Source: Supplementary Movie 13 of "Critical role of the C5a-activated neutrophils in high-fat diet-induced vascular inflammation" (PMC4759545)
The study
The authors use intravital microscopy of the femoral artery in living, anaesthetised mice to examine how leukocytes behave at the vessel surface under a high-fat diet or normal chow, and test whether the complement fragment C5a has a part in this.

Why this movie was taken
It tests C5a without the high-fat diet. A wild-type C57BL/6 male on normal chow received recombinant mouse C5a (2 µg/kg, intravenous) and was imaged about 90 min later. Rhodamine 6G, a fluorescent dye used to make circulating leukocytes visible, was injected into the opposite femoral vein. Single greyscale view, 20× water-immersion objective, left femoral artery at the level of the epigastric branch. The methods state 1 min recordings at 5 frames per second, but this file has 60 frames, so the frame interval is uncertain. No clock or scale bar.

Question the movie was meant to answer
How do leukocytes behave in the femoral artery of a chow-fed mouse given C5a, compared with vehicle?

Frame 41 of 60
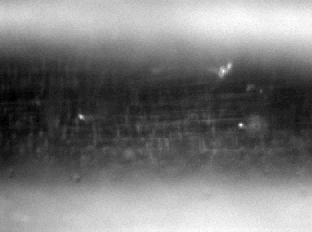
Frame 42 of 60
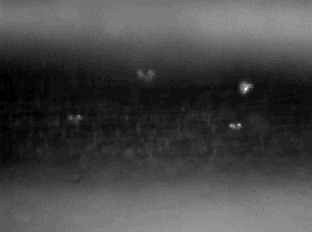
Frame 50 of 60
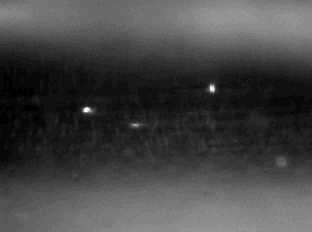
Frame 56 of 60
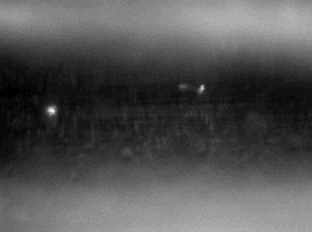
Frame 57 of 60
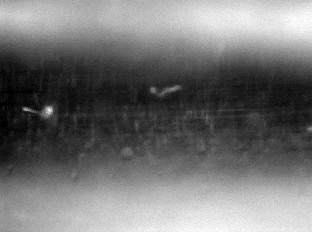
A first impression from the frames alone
A release, a long flight and a recapture appear to be recorded within one exposure. Seen: frame 49 has a bright curved smear starting where the frame 48 arch ended, a thin faint line along the flow, and a faint spot more than ten cell diameters downstream. In frame 50 the smear is gone and a bright compact body sits about one diameter beyond that spot. Inference: one leukocyte lingered, broke free, crossed the gap quickly (thin dim line), and was caught again near the end of the exposure (dim spot, little dwell time). The wall would then catch a cell that had just been freed, so losses from the field need not be final. Two cells that happen to share a lane remain possible.

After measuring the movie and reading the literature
Artery leukocyte slips free, then re-catches downstream
In a mouse artery, a single frame appears to record one white blood cell letting go of the wall, being carried about ten cell widths by the flow, and being caught again, and one similar event appears in a second mouse.

Leukocytes on an inflamed vessel wall are held by short-lived bonds against fast flow. A cell that loses them can be swept away or can bind again. The first reader suspected that frame 49 holds the whole sequence: release, flight and recapture. The missing test, high-speed imaging, cannot be run on this file; within it, the pixels favour that reading.

In frame 48 the cell draws an arch ending at x=208. In frame 49 a smear begins there and runs to x=183, a thin line continues along the flow, and a spot sits at x=96. By frame 50 the smear is gone and a compact cell lies at x=88, then creeps on. The line's summed signal, about 3,850, exceeds all 42 null boxes (maximum 2,081). It does not continue beyond the spot. Upstream of the smear there is weaker, model-dependent signal, 499-1,507, which keeps a second cell possible.

The reader proposed signal conservation as the test. Smear, line and spot add to 13,193-14,423; the same cell in neighbouring frames gives 12,954-13,741 (sd 2,042-2,342). That passes, but single-cell brightness varies by tens of percent and two partial cells could also sum to one, so the bounded line carries equal weight.

The flight speed, 240-260 px per exposure, resembles streaks of unattached cells in the vehicle movie, which cover up to about 250 px per frame and join from frame to frame. The cell was probably free near the wall. About 63 µm and 0.9 mm/s follow only if the figure panel is uncropped and each frame lasts 0.2 s. Complete bond loss is inferred; the molecules and any role of C5a are untested.

One similar event appears in Movie 5, from a high-fat-diet mouse; a second there and one in frames 40-42 here failed the measurements. None was clear in Movies 14 or 16. Recapture is not the rule: in frame 49 the left cell of the upper pair also left, and no body was seen downstream in its lane.

The figure for this experiment, Fig. 3c, and the legends give stills and counts only. Detachment and downstream reattachment of one neutrophil has been shown in mouse venules (PMC4474963). What is left as new is the large artery, the long hop and its near-wall speed; my search was limited.

Verdict: a well-supported single event with one likely repeat, an arterial example of a known behaviour. Disappearance from a spot need not mean loss from the wall. How often needs faster imaging and many tracked releases.

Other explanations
1) Two cells sharing a lane (about 10%). For: upstream signal of 499-1,507 per 70 px; unattached streaks elsewhere; two cells each present for part of the exposure could by chance total one. Against: a newcomer should leave an upstream line as strong as the gap line, and a departing cell should leave one beyond the spot, where signal is -546 to -757 per 70 px. A departing cell that lifted deep into the flow could leave none.
2) The cell never fully detached but rolled fast or was dragged on a long tether (about 5-8%). For: rolling cells jump when tethers break (PMC4928115, PMC8230032). Against: the review gives jumps of about 2 µm; this is about ten cell diameters at the speed of unattached cells. Complete bond loss cannot be imaged here.
3) Frame blending, compression ghost or tissue motion (about 1-2%). For: a 60-frame file where 300 frames were expected. Against: blending two positions gives no continuous line; most other cells in frame 49 stay put; the spot is 8 px from the frame 50 body.
4) A sling or membrane tether bridging the gap (below 1%). Against: about 60 µm long, and the upstream body disappears.

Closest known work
PMC4474963 (passages read): nearest. Intravital sequences in mouse venules (Figs 11-12) show a neutrophil detaching, moving downstream and reattaching by a long pseudopod; simulations show brief tethers before firm adhesion. Same: release then downstream recapture of one cell in vivo. Left as new: it is seen in a large artery, over about ten cell diameters, at about the speed of free near-wall cells; no pseudopod is resolved.
PMC4928115 (passages read) and PMC8230032 (passages read): forward jumps of rolling neutrophils after tether breakage. Differs: short jumps, cell stays attached.
PMC10587353 (passages read): human mucosa; stop-and-go motion; cells that detached after brief contact were excluded. Differs: no recapture followed.
PMC6269544 (passages read): malaria-infected red cells with velocity peaks suggesting transient detachment, in vitro. Differs: other cell.
PMC3098847 (passages read): a femoral artery assay of the same type; counts cells still for 3 s, does not follow releases.

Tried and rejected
The earlier wider reading, that release is often not final and cells form a recycled population, is withdrawn: no systematic count of releases and outcomes was made, and the few seen include losses (upper-lane cell in frame 49; vehicle cell after frame 50). A row-wise search for lines present only in the gap mostly found bright cells, so it was not used as a count. Main movie frames 40-42: a cell appears at x about 148 after a spot near 157, but its faint line is not bounded downstream and brightness changes sharply; not counted. Movie 5 frames 4-6: start 2,304, line about 500, end 1,923 against 7,732 and 6,752, so the signal does not add up to one cell (about 4,700) under changing scaling; not counted. A literature search was refused because the quota was used.

